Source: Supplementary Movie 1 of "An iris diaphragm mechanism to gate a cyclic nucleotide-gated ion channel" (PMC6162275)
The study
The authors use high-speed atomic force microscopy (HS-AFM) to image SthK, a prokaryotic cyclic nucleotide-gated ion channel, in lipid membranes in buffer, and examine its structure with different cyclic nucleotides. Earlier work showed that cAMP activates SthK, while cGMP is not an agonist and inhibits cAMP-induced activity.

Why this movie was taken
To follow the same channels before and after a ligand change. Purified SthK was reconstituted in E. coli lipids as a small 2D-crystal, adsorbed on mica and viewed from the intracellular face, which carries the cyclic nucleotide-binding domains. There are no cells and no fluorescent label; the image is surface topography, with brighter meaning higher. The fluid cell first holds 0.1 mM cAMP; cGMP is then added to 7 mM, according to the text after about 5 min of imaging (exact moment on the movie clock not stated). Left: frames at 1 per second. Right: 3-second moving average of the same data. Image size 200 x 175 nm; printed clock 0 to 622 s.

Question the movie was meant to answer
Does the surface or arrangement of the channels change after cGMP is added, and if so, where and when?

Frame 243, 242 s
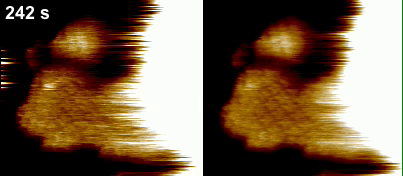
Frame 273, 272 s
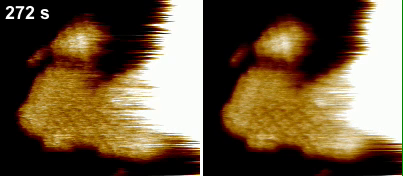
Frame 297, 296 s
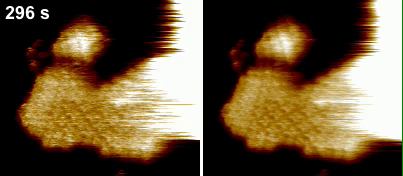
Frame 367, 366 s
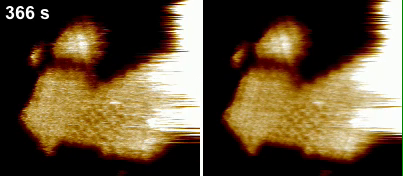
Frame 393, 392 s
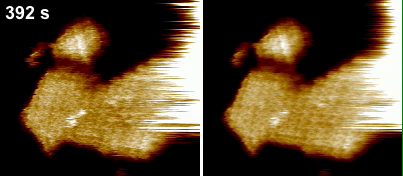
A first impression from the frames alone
Channels convert from the margin inward: a boundary waits for over a minute, advances about 20 nm, then creeps to completion. Seen in frames: after the +cGMP card the marginal band is already smooth at 242 s while deep CNBD rows recover in the centre. The boundary hardly moves until 338 s. At 340 s it lies much further in, and the last rows shrink away by about 396 s. Established: ligand diffusion across about 200 nm is far faster than this, so ligand access to the centre cannot explain a wait of minutes. Inference: contacts between channels probably make conversion cooperative. Marginal channels, with fewer neighbours, would go first, and strain would hold the interior until a group gives way. The single-scan panel shows a smoothed image at 340 s, so hidden real time could exaggerate the suddenness of the step. It would not explain the order from margin to interior.

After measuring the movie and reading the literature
Channels switch mostly edge-first, but one-sidedly
After cGMP is added, packed ion channels in one patch switch first along the left and top edges, as the authors report for the border, but the order also runs left to right, and the one sudden jump falls at a probable join in the movie.

The claim that this reading needs most, a general rule of margin before interior, passed only in part. In Movie 1, the one patch that could be measured, I compared each site with its own state before cGMP and at the end. Before cGMP nearly every site held the cAMP packing, with no gradient. Just after the card, 7 of 29 outer sites but 17 of 28 inner sites still held more than half of it; before the jump the counts were 14 of 29 and 24 of 28. So outer channels do convert first on average. But left-to-right position predicted the order better than distance to the margin, and just after the jump margin distance predicted nothing (rho 0.10). The remaining cAMP area then lay to one side and reached the lower free edge. Two earlier forms of the test gave no usable margin trend, and Movie 2 did not support the order when measured, though its lobes appear to change early by eye.

The pause is local. The left boundary stood nearly still from 243 to 338 s, while the authors' curve for the whole patch fell from about 0.85 to about 0.47.

The jump is one event: a band about 20-25 nm wide changed from 9 of 10 sites in the cAMP packing to 0 of 10, while sites farther right barely changed. It coincides with the only smoothed single-scan image among the decoded frames, so joined recordings or missing time may exaggerate it. Raw timestamps would be needed and are not available. The finish includes a quick loss near 390 s, so it is not simply a creep.

What is seen is a change of lattice with an outer-first and left-first order in one patch. That neighbour contacts or strain cause this is inference: there is no mock injection, size series or isolated-channel test. Ligand diffusion is too fast to explain the order. An effect of the tall neighbouring material, or some scan bias along x, cannot be excluded.

The source paper already states the border-to-centre progression, outlines and plots it in this very patch, and gives the neighbour-contact, domino-like explanation; the reviewers discussed it. Supplementary Fig. 3 shows converted areas at or near edges after cAMP removal too. What I did not find discussed is the one-sidedness and the uneven pace. With one patch and one doubtful jump, that is a weak lead.

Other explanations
1. One-sided front set by the tall neighbouring material or by local anchoring. FOR: rho with x up to 0.76 against 0.10 for margin distance. AGAINST: the top frame also converts early; x and nearness to tall material cannot be separated in one patch. About 35% as a substantial contributor; compatible with lattice control.

2. Ligand-access front. AGAINST: diffusion over 200 nm takes well under a second (established); reviewer and authors agree that ligand is uniform. About 2%; slow bulk mixing may set the overall pace (about 25%).

3. Film join at 340 s. FOR: unique smoothed single-scan frame at the largest texture change. AGAINST: clock continues; no cut is mentioned in the Methods passages read; Fig. 3c uses the same clock. About 60% as a contributor to the suddenness. It cannot explain order outside that frame.

4. Scan, flattening or display artefact. FOR: order follows x, the direction of the bright streaks, and display brightness changed at the card. AGAINST: the reciprocal lattice changes; zones in the same scan differ, including along y (rho 0.41-0.58 during 243-366). About 5% for the main effect; it may bias the x trend.

5. Tip-driven change. AGAINST: about 234 s of scanning before the card left 26-28 of 29 outer sites intact. No mock injection. About 5%.

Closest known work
NEAREST: PMC6162275 (source, opened): same patch, same border-to-centre statement and same explanation, with the area plotted. Left over: the left-to-right bias and the stepwise pace, which I did not find discussed.
PMC5034309 (MloK1 HS-AFM, opened by keyword): a related channel; individual subunits blink with low cooperativity in ligand unbinding; the passage returned showed no moving front.
PMC9663499 (SthK intermediates, opened by keyword): cites the source; the search returned no lattice kinetics.
PMC7979858 (riboswitch crystals, abstract only): ligand-triggered cooperative crystal phase transition; a different molecule.
PMC4337605 (cofilin on actin, abstract only): cooperative spread to neighbours; a filament.

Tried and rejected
Went against or failed: (a) last-time-of-lattice per site gave no margin trend in Movie 1 (34 of 84 sites scored, rho 0.06) or Movie 2 (47 of 198, rho 0.10); it scored few early-converting sites and was misled by late bright debris. (b) Raw amplitude against margin distance was dominated by edge signal that persists in the end state (rho -0.45 before cGMP, -0.47 at the end), so each site was then scaled between its own before and end values. That final measure was chosen after the others failed. (c) Movie 2 maps did not support the order. (d) The Movie 1 half of a check had selected the wrong region and is discarded. (e) A single-peak area threshold was too noisy. (f) Outline change alone did not single out 340 s. Literature searches gave no closer match. Raw scans and timestamps are unavailable, so hidden time at 340 s cannot be tested.

